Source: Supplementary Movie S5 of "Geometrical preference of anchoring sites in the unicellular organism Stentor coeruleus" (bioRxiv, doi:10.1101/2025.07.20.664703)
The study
The authors put single Stentor cells in shallow, quasi-two-dimensional agarose chambers with differently shaped walls, corners and channels, and film how they swim and where they attach. The cells have cilia over the body and a stronger ciliary band at the front end, and can change body shape.

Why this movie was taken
It is one of a set comparing a cell's encounters with corners of different angles; this one is a 135-degree corner. One untreated, pond- or river-type cell collected in Japan and kept in culture is filmed in a single panel by brightfield through a stereo microscope, under dim red light to avoid light responses. There is no fluorescent marker; the cell appears dark on grey. Chamber recordings were taken at 4 frames per second; the movie plays at 2× speed. The time between the frames supplied here is not stated. Scale bar (white) 0.5 mm. The wall is not labelled in the frames.

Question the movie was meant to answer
How do the cell's position, orientation, shape and speed change, if at all, around a 135-degree corner?

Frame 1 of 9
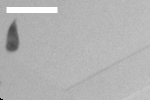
Stentor coeruleus is a single cell large enough to have a clear front and back. At its broad anterior end, a band of membranelles (fused rows of cilia) drives feeding currents and contributes to swimming, while rows of body cilia propel and steer the cell. The tapered posterior carries the holdfast, with which a Stentor can anchor and stretch into a trumpet to feed. Beneath the cortex, contractile myonemes can shorten the cell within milliseconds, and microtubule ribbons help it re-extend more slowly. The cell therefore alternates between swimming and attached life, and the experiment asks whether the geometry of a 135-degree corner alters its path, shape or speed.

Here the cell is a smooth teardrop about 0.3 mm long and 0.12 mm wide, with the blunt, presumably anterior end opposite a fine pointed tail. That is the cone form typical of free swimming (PMC9663998), neither the ball of full contraction nor the long trumpet of a feeding cell. Its tail touches no visible surface, so it is probably unattached, though one frame cannot show motion. The clear oblique line is probably one chamber wall, still more than 0.5 mm from the cell. A second, very faint wall slopes down to the same corner and passes just ahead of the cell. The blunt end points at it steeply, at about 60°, and its nearest edge is only about 0.03 mm away, so cilia there could already be touching or feeling the wall.

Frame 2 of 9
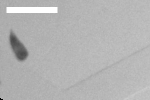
The cell is swimming freely, blunt end first, and its front is being turned along the wall it was facing. Its centre has advanced about 0.1 mm, which supports the blunt end being anterior and rules out fixed tail attachment. Its heading has swung by roughly 30°, the front moving toward the corner while the tail swept the opposite way, so the body rotated as well as travelled. The faint first wall runs from the corner back past the cell's front, whose edge is now about 0.02 mm from it, and the angle between body and wall has halved from about 60° to just under 30°.

Wall interaction is therefore the likeliest cause of the turn. In Paramecium and Tetrahymena, cilia that touch a surface almost stop beating, and the lopsided thrust this leaves turns the body (PMC6284593); whether Stentor steers this way is a guess here. Plain mechanical pivoting on the wall, drag, or a self-generated arc that happens to suit the wall are also possible. Length stays near 0.3 mm, so there is no sign of myoneme contraction, and the slight lean of the tail away from the wall is small enough to reflect an asymmetric outline as much as bending.

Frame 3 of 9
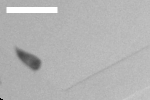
The cell completes its turn onto the first wall and begins to follow it toward the corner. Its heading swings a further 26° or so in the same direction, which brings the body to within about 5° of parallel with the wall, with the whole front half only about 0.02 mm away. Its centre moves about 0.16 mm, against roughly 0.1 mm before. If the frames are evenly spaced, the cell was slowest while it pointed into the wall and is gaining speed as it lines up. The tail travels about as far as the front, which confirms that the cell is unattached.

Two successive turns that end at alignment, in ciliary range of the wall throughout, fit wall-guided reorientation better than a spontaneous arc, although cilia are not resolved and contact itself cannot be seen.

Length stays near 0.3 mm, so the turn involves no visible contraction. The outline is almost the same as one frame earlier: an obliquely cut front and a tail leaning away from the wall. That argues against a large change of shape or roll during the turn.

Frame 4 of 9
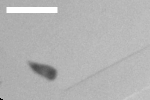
The cell is following the first wall toward the corner and still gaining speed. Its centre moves about 0.18 mm, up from 0.16 mm, and it travels almost parallel to the wall. Its heading swings only about 12° in the same direction, so the front now points slightly away from the wall while the middle and rear flank stay within about 0.01 mm of it, as close as these frames can resolve. A cone broad at the front naturally lies this way when its side rests on a surface: the flank follows the wall and the body axis tilts outward by roughly the cone's half-angle. Front and tail advance by similar amounts, as expected of unattached ciliary swimming.

The remaining heading would carry the cell into the second wall just past the corner, with its front about 0.14 mm short. The first wall is faint and may curve slightly, so angles to it are good only to about 10°.

Length holds near 0.3 mm. The obliquely cut front persists from the previous frames, so it is probably a maintained asymmetric posture, such as a tilted oral end, and not a passing view of a rolling cell, although similar roll phases could coincide.

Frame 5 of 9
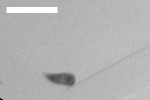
The cell drives its front into the second wall just beyond the corner, at full pace and without stopping or backing up. Its centre advances about 0.19 mm, slightly more than in the last interval, while its heading turns another 16° or so in the same direction. The front is now peeling off the first wall, about 0.08 mm away, while the rear flank still lies within about 0.02 mm of it. The front's wall-side edge reaches the second wall within the resolution of the frames, so for this moment the cell spans the corner, close to both walls at once. It must turn about 35° more to lie along the second wall.

Mechanical stimuli can trigger fast myoneme contraction in Stentor, but length stays near 0.3 mm. A contraction hidden between frames is unlikely, because a contracted cell takes many seconds to regain its cone shape (PMC9663998). The turn thus probably comes from continued forward beating with uneven thrust or from the wall pushing on the front, which motion alone cannot separate.

Fine oblique stripes at the front may be part of the membranellar band or cortical rows, but they are barely resolved and lie against the wall's edge, which could produce them optically. They are weak evidence for rolling.

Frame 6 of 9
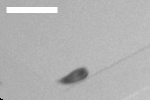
The cell rounds the corner by sharpening its turn while still swimming forward. Its heading swings about 30°, roughly double the previous turn, bringing the body within about 5° of the second wall. The centre advances about 0.13 mm, down from 0.19 mm, so meeting the wall costs it about a third of its speed if the frames are evenly spaced. The front and mid-flank now lie against the second wall within the resolution of the frames, so contact by cilia is likely during the turn, and the rear has come away from the first wall. Length stays near 0.3 mm and the cell does not back up, arguing against myoneme contraction or sustained ciliary reversal, though a brief reversal could fall between frames.

The wall-facing flank is convex and the opposite one flat to slightly concave near the tail. The cell had much the same outline along the first wall, and any added bend of its midline is under one-hundredth of a millimetre, so the body turned almost as a rigid cone. Steering therefore probably depends on uneven ciliary thrust and the push of the wall more than on bending.

The same dark and pale regions remain in view and on the same sides, which suggests little rolling, though a whole roll could have intervened.

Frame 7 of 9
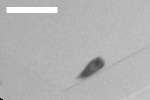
The cell has left the bend and is swimming along the second arm at its earlier pace. Its centre advances about 0.19 mm, up from 0.13 mm, so if the frames are evenly spaced, the slowing at the corner lasted about one interval. The travel direction is within a few degrees of the wall, while the body has turned another 15° or so and now points roughly 10° away from it. The middle and rear flank lie against the wall within the resolution of the frames, and the front has drawn off to about 0.015 mm.

This repeats the posture the cell held along the first wall: a cone resting its side on a surface follows it with the flank, so its axis tilts outward. The body thus need not be leaving the wall, although turning thrust that outlasted alignment, or flow along the flank, could give the same angle.

Length remains near 0.3 mm, without contraction or tail attachment. The wall-facing flank is straighter toward the front, by an amount close to the resolution limit. The frontal streak stays on the wall side, which suggests little net rolling, though whole rolls between frames remain possible.

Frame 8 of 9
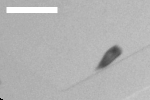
The cell keeps swimming along the second arm while its front peels gradually away from the wall. Its centre advances about 0.2 mm, slightly more than in the previous interval, so pace is maintained if the frames are evenly spaced. The heading turns only about 7° more, much less than at the corner, and now points roughly 15–18° away from the wall. The front's wall-side gap has widened to about 0.04 mm, whereas the rear flank stays against the wall, less than 0.01 mm away, and its tail travels almost parallel to the wall.

The cell therefore travels less outward than it points. Its heading now exceeds the tilt expected of a cone lying with its flank on the wall, so the front is truly lifting. Wall flow or drag may be holding the rear close while cilia on the front turn the cell outward, though an asymmetric body could also swim off its apparent axis. The continuing turn in the original direction could mean a persistent steering bias.

Length remains near 0.3 mm and the flank streak still faces the wall, so neither contraction nor large net rolling is evident. The free flank has become slightly more humped and the wall flank flatter, a change near the resolution limit that a small roll could produce.

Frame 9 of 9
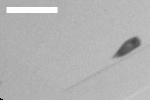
The cell keeps swimming along the second arm, but it has now reversed its turn and is swinging its front back toward the wall. Its heading comes back by roughly 9°, to within about 8° of parallel. The front's gap narrows slightly while the tail and rear flank move outward, so the body pivots about its middle as it advances and the whole wall-side flank now runs about 0.02–0.03 mm off the wall. Its centre moves about 0.2 mm almost exactly along the wall, at an unchanged pace.

This argues against a persistent one-way steering bias. The outward peel now looks more like part of a wobble around the wall's direction, as helical swimming or flow between cilia and wall could produce; active correction is also possible. The wall-side streaks are less distinct and a paler mid-body patch, perhaps a vacuole, is clearer and lies more toward the free side, so slight rolling is plausible.

Length remains about 0.3 mm. Through this one pass, the cell rounded the corner by turning along one wall and then the other, with brief slowing but no visible contraction, clear bending or attachment.

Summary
A swimming Stentor propels itself with body cilia and its anterior membranellar band. Uneven thrust, body asymmetry and nearby walls can all redirect it. Times are given as frame numbers; the chamber recordings were taken at 4 frames per second, so one interval is probably 0.25 s. In frame 1 the unattached cell pointed steeply (about 60°) at a very faint first wall, its front only about 0.03 mm away. In frames 1–3 it turned about 58°, ending nearly parallel to that wall, while its displacement per interval rose from 0.11 to 0.16 mm. In frames 3–5 it followed the first wall within about 0.02 mm, sped up to 0.19 mm and brought its front onto the second wall just past the corner. In frames 5–6 it turned about 30° against the second wall and displacement fell to about 0.13 mm. By frame 7 displacement was back to 0.19 mm, and in frames 7–9 it followed the second wall at about 0.2 mm per interval, its front swinging slightly outward and then back. Length stayed near 0.3 mm. Continuous forward ciliary swimming guided by the walls probably explains the passage; contraction, backing up and attachment were not seen.

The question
This movie answers partly. Position and orientation changed clearly: the cell passed from the first arm to the second (frames 4–7), staying within about 0.02–0.03 mm of one wall or the other, and its axis ended about 8° from the second wall (frame 9). Its heading rotated roughly 130° overall, of which about 58° aligned it with the first wall before the corner. Shape changed very little: length and projected area stayed within about 6% and 3%, and any bending was at or below the resolution limit. Speed fell by about a third for one interval at the corner (frames 5–6), from probably about 0.8 to 0.5 mm/s, and recovered at once. It was lower still in frames 1–2, when the cell was turning from pointing at the first wall, so slowing may depend on how steeply the cell meets a wall and not on the corner itself. In the companion 90-degree movie, one cell nearly stalled for several frames before turning out, so a 135-degree corner seems to obstruct less. One cell per angle cannot establish that.

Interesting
1. The cell was slowest when it pointed into the first wall (frames 1–2) and dipped again when its front met the second wall (frames 5–6). Both times it turned the same way and left roughly along the wall. This suggests that simple wall encounters, repeated twice, carry it through the corner. Confidence is moderate, because the first encounter was already under way. Measuring speed loss against approach angle in many cells, on straight walls and at corners, would test it.

2. While following either wall, the cell's flank lay along it and the body axis pointed about 10° outward (frames 4 and 7). The cone shape alone could give this angle. In Paramecium and Tetrahymena, cilia touching a surface almost stop beating, which turns the nose toward the wall and keeps the cell sliding (PMC6284593). Whether Stentor's wall-side cilia do the same is unknown; tracer beads and high-speed imaging of the gap would show it. Confidence is moderate for the geometry and low for the mechanism.

3. The outline, tail lean and internal dark and pale regions stayed nearly the same from frame 1 to frame 6, and only in frames 7–9 did the wall flank flatten and the pale patch shift toward the free side. The cell probably rolled little while following the walls, unlike the spiralling usual in free-swimming ciliates. Rolls synchronous with the frames cannot be excluded. Confidence is low to moderate. Faster, higher-magnification imaging of the cortical stripes and oral band would settle it.

